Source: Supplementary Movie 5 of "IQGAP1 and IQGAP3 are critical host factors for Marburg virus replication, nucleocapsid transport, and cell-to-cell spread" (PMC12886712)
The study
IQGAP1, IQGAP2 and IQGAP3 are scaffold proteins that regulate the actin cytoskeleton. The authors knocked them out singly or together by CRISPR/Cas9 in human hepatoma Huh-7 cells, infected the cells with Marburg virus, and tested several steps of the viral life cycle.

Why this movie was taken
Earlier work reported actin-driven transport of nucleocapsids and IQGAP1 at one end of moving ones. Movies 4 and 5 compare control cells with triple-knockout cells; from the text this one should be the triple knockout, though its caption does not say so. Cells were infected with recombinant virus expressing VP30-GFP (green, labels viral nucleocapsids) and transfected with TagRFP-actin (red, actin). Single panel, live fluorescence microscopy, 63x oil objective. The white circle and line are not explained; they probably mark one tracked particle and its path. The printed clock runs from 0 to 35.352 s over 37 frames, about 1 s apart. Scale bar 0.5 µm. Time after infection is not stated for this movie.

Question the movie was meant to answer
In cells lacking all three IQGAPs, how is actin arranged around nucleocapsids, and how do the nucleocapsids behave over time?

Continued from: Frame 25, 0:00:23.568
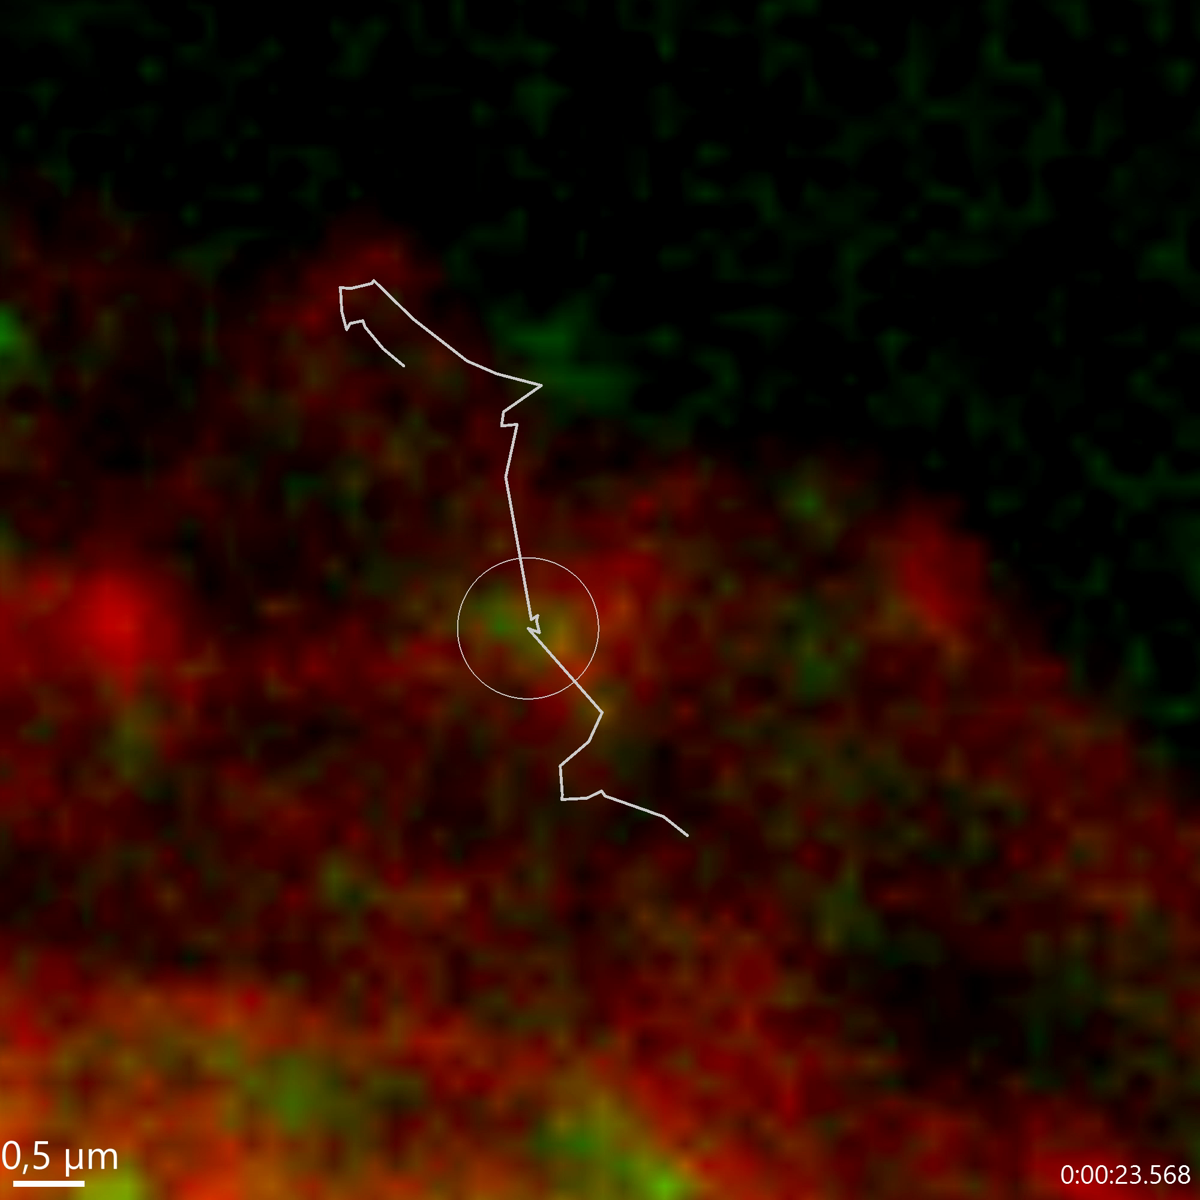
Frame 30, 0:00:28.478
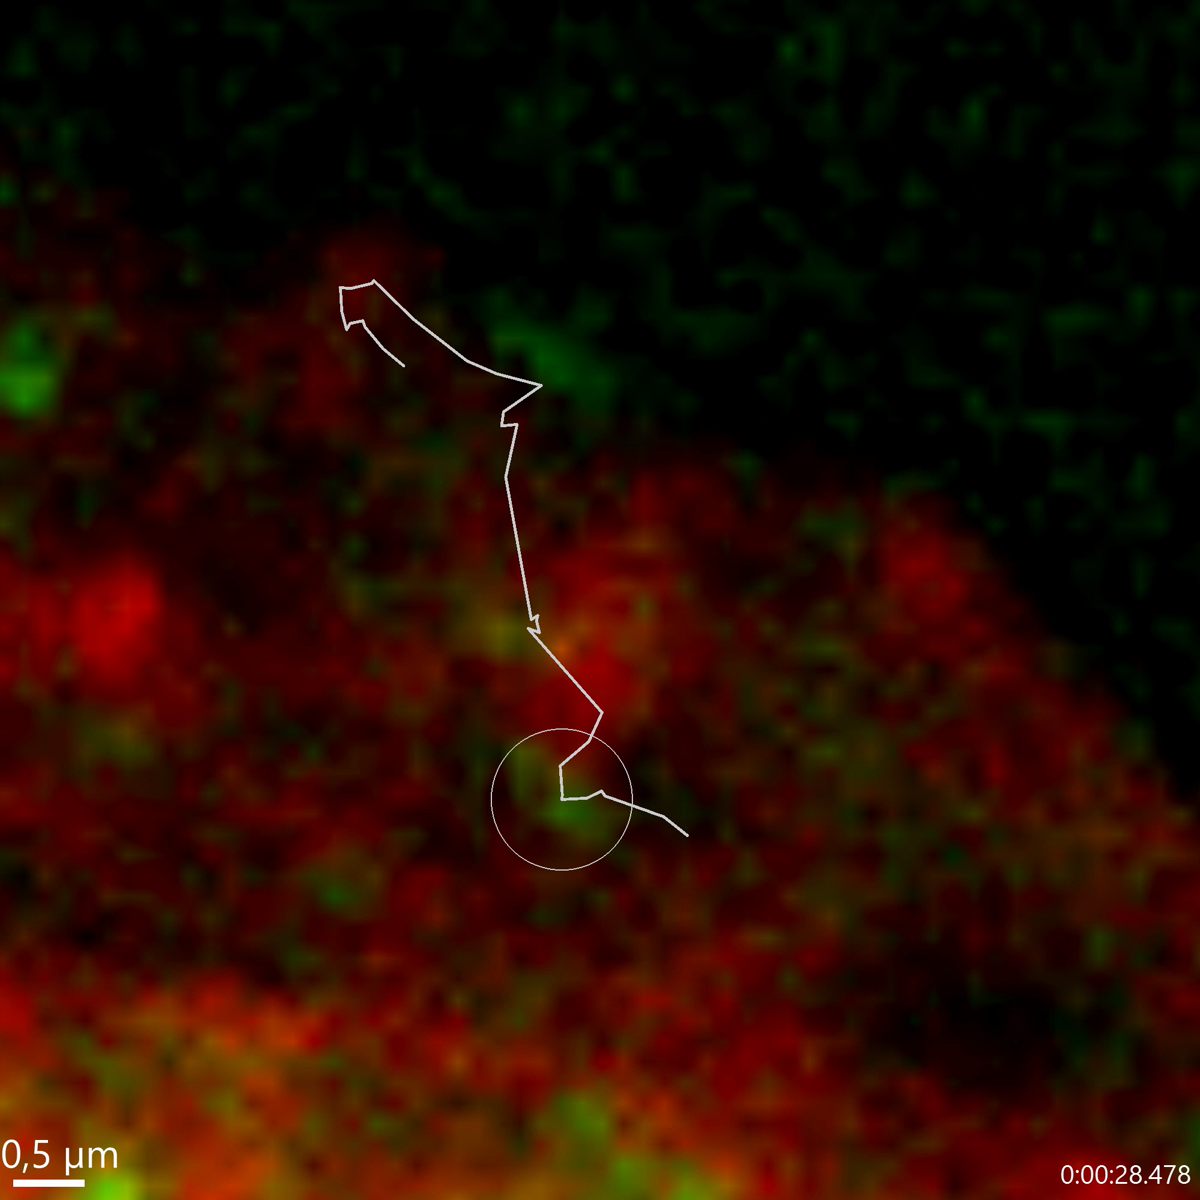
The nucleocapsid pulls away from the actin patch, moves deeper and stalls, while actin thickens in the place it has just left. Its streak was already emerging at 23.6 s, so it covers this stretch at about 0.2 µm/s and does not leap 0.8 µm in one second as the tracking circle does. VP30-GFP beside the patch falls back to its earlier brightness and keeps its former place and orientation. A resident nucleocapsid therefore probably stayed there while the tracked one passed by, although a swap cannot be excluded.

TagRFP-actin on the patch's inner side has risen by about a quarter since the particle left, and it now extends toward the particle's trailing side. This is the order expected if filaments form behind the rod and push it inward, but the patch could be remodelling independently. The actin does not clearly touch the streak, so the push, if it happened here, is not seen directly.

Between 25.5 s and the stall the streak swings by about 70°, away from its inward axis, as if the rod were pivoting in the actin mesh. Torque from filaments at one end or thermal rotation could do this.

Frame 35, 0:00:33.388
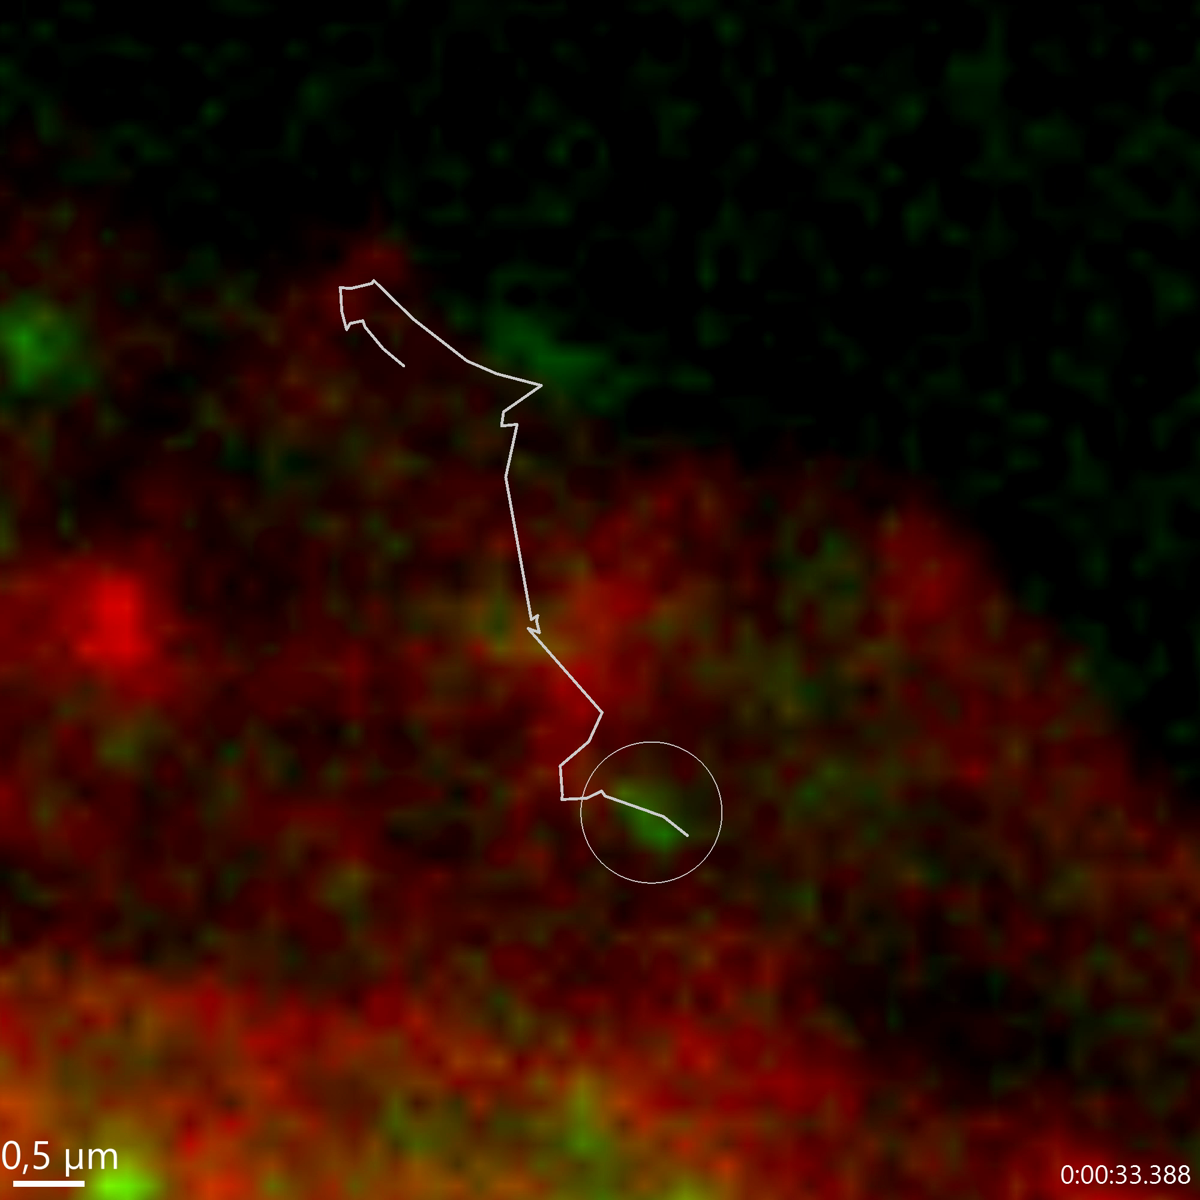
The nucleocapsid turns again and runs roughly parallel to the cell margin, so its stop-and-go movement continues beyond the actin patch. It creeps about 0.3 µm in two seconds and nearly halts while its streak stands steeply across the coming route. In the next second it advances about 0.35 µm as the rod rotates toward its heading, to within about 25°, then rests again. Partial alignment during the fast step is compatible with a push from one end, although a single step cannot exclude passive drift.

Dense TagRFP-actin now reaches further inward from the patch, filling the track the particle took and coming close to where it stalled. Actin midway along that track is about 40% stronger than before the particle passed. It follows the route but lies roughly half a micrometre behind, so it looks like a diffuse wake of filaments rather than a tail attached to the rod. Actin at the rod itself is still sparse. VP30-GFP beside the patch and the marginal nucleocapsid largely hold position, again arguing against bulk flow.

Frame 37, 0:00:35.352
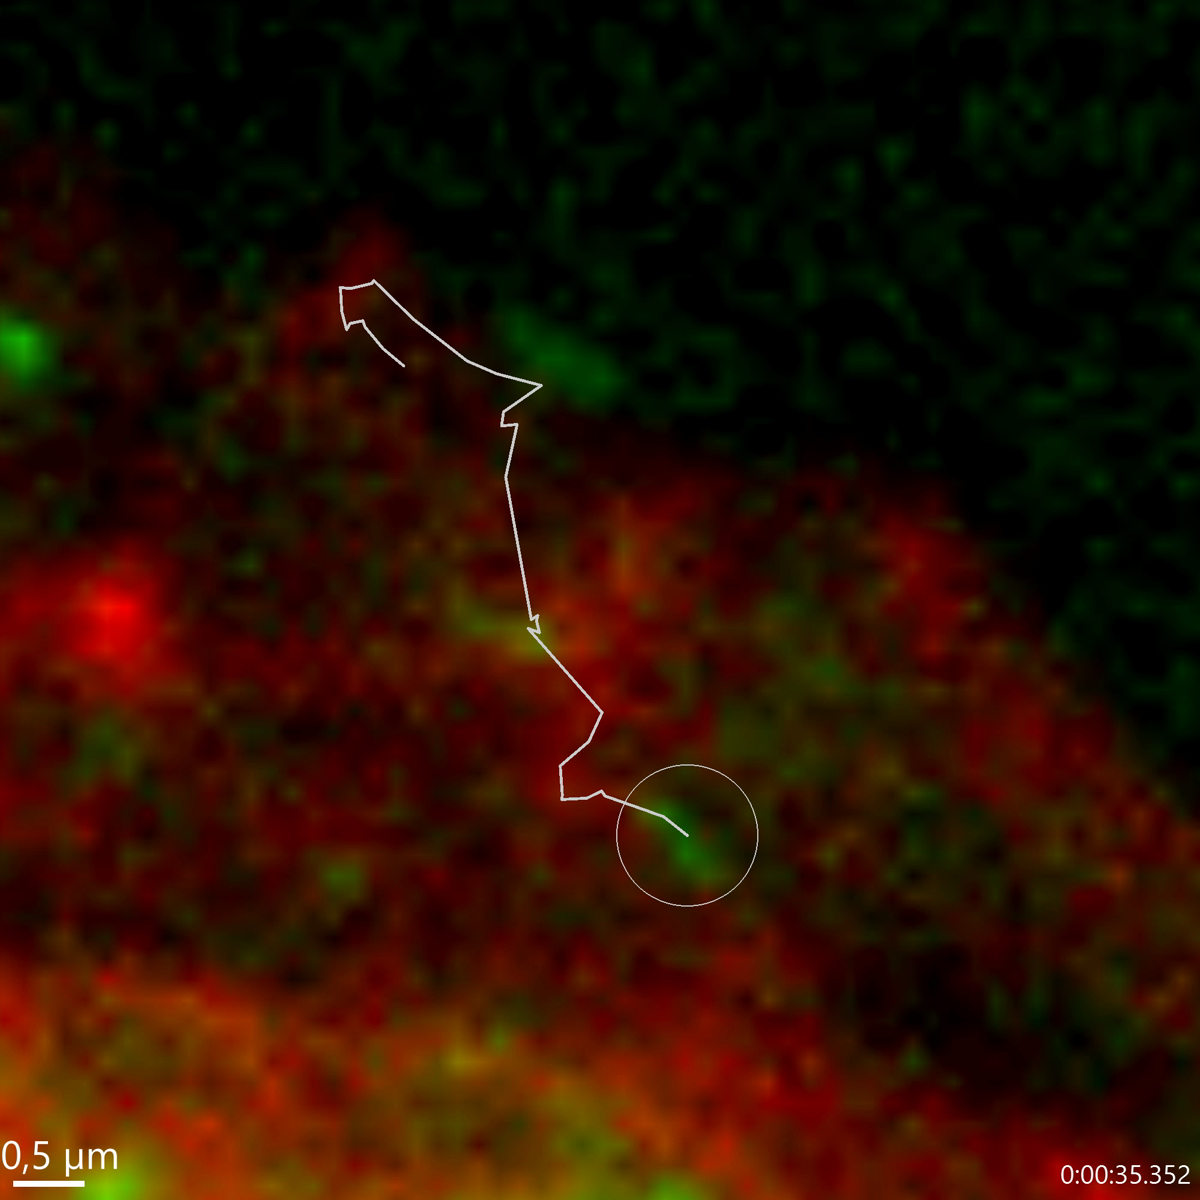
The nucleocapsid keeps moving in starts and stops to the end: it shifts under 0.1 µm in one second, then about 0.2 µm in the next, continuing roughly parallel to the cell margin. Its VP30-GFP streak lies close to this heading, again compatible with a push from one end. No compact tail touches the rod, but TagRFP-actin still fills the track behind it, while the marginal rod and the signal beside the actin patch stay in place.

Over the whole path, actin at the places the nucleocapsid leaves rises by about 40% within some three to seven seconds, while actin ahead of it does not change. The excess is greatest about 1 µm behind it, so the particle draws a diffuse actin wake. That fits filaments built behind a moving rod, though the wake could also be the cortex responding to its passage.

Over 35 s the streak itself travels about 6.6 µm, just under 0.2 µm/s on average, for a net shift near 4 µm. If this is the triple knockout, IQGAPs are probably not essential for nucleocapsid movement or for this wake, perhaps because other actin regulators suffice. One particle cannot show whether speed or directionality is normal. It ends inside the cell, and no budding was seen.

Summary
Marburg nucleocapsids must travel from inclusion bodies to the plasma membrane, and other work attributes this to actin polymerization. In this Huh-7 cell, presumably lacking all three IQGAPs, one VP30-GFP-labelled nucleocapsid moves by stop-and-go. It creeps to the cell margin and pauses in a bulge where actin builds up (0–10.8 s), then runs about 1 µm along the edge at up to 0.4 µm/s (10.8–13.7 s). It stops beside a stationary rod without passing it, turns inward, and travels 1.7 µm at about 0.35 µm/s (18.7–23.6 s). On the way it overlaps a resident nucleocapsid beside an actin patch and most simply passes it, though a swap is possible. It then slows, stalls at 28.5 s, pivots, and continues roughly parallel to the margin until 35.4 s. The streak's path totals about 6.6 µm for a net 4 µm; the tracking circle's two jumps of 0.8–1 µm are not real leaps. Nearby actin patches and the marginal rod stay largely in place, which argues against bulk flow. A second, broader VP30-GFP signal deeper in the cell moves about 1.9 µm between 6.9 and 22.6 s. No budding is seen.

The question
The movie answers partly. Actin is a diffuse, mottled cortex with a few dense patches, and no compact comet tail is attached to the rod. Even so, actin rises by about 40% at the places the nucleocapsid leaves, peaking about 1 µm behind it, with no rise ahead. It is clearest at the marginal bulge (8.8–13.7 s), which later fades, and along the track inward from the patch (28.5–35.4 s). The two particles tracked in the companion movie, presumably control cells, also leave more actin behind them. If this is the triple knockout, IQGAPs are not strictly required for directed movement or for this wake. One particle cannot show whether speed, directionality or wake strength is normal, and the order of events does not prove that actin drives it.

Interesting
The nucleocapsid reaches the margin and then travels inward. Arrival may not commit it to budding, perhaps because it missed a VP40-rich site. I am confident of the turn at 18.7 s, a little less of identity after the overlap at 21.6 s. Tracking with labelled VP40, in control and knockout cells, would show whether returns happen where VP40 is absent.

Actin brightens behind the particle before and during its fast departure from the bulge, and the rod lies along its heading in several steps (18.7 and 35.4 s) but pivots while stalled (28.5 s). This could mean bursts of polymerization at one end separated by reorientation, like the pulsing tails seen on Ebola nucleocapsid-like structures (PMC7407605). Confidence is moderate. Faster imaging with Arp2/3 inhibition could test it.

A second rod stays at the actin-poor margin for all 35 s, keeping nearly the same orientation. It could be docked, enveloped in a protrusion, or a released virion stuck outside. Its immobility is clear, its state is not. A membrane marker, surface GP staining without permeabilization, or correlative electron microscopy would distinguish these.

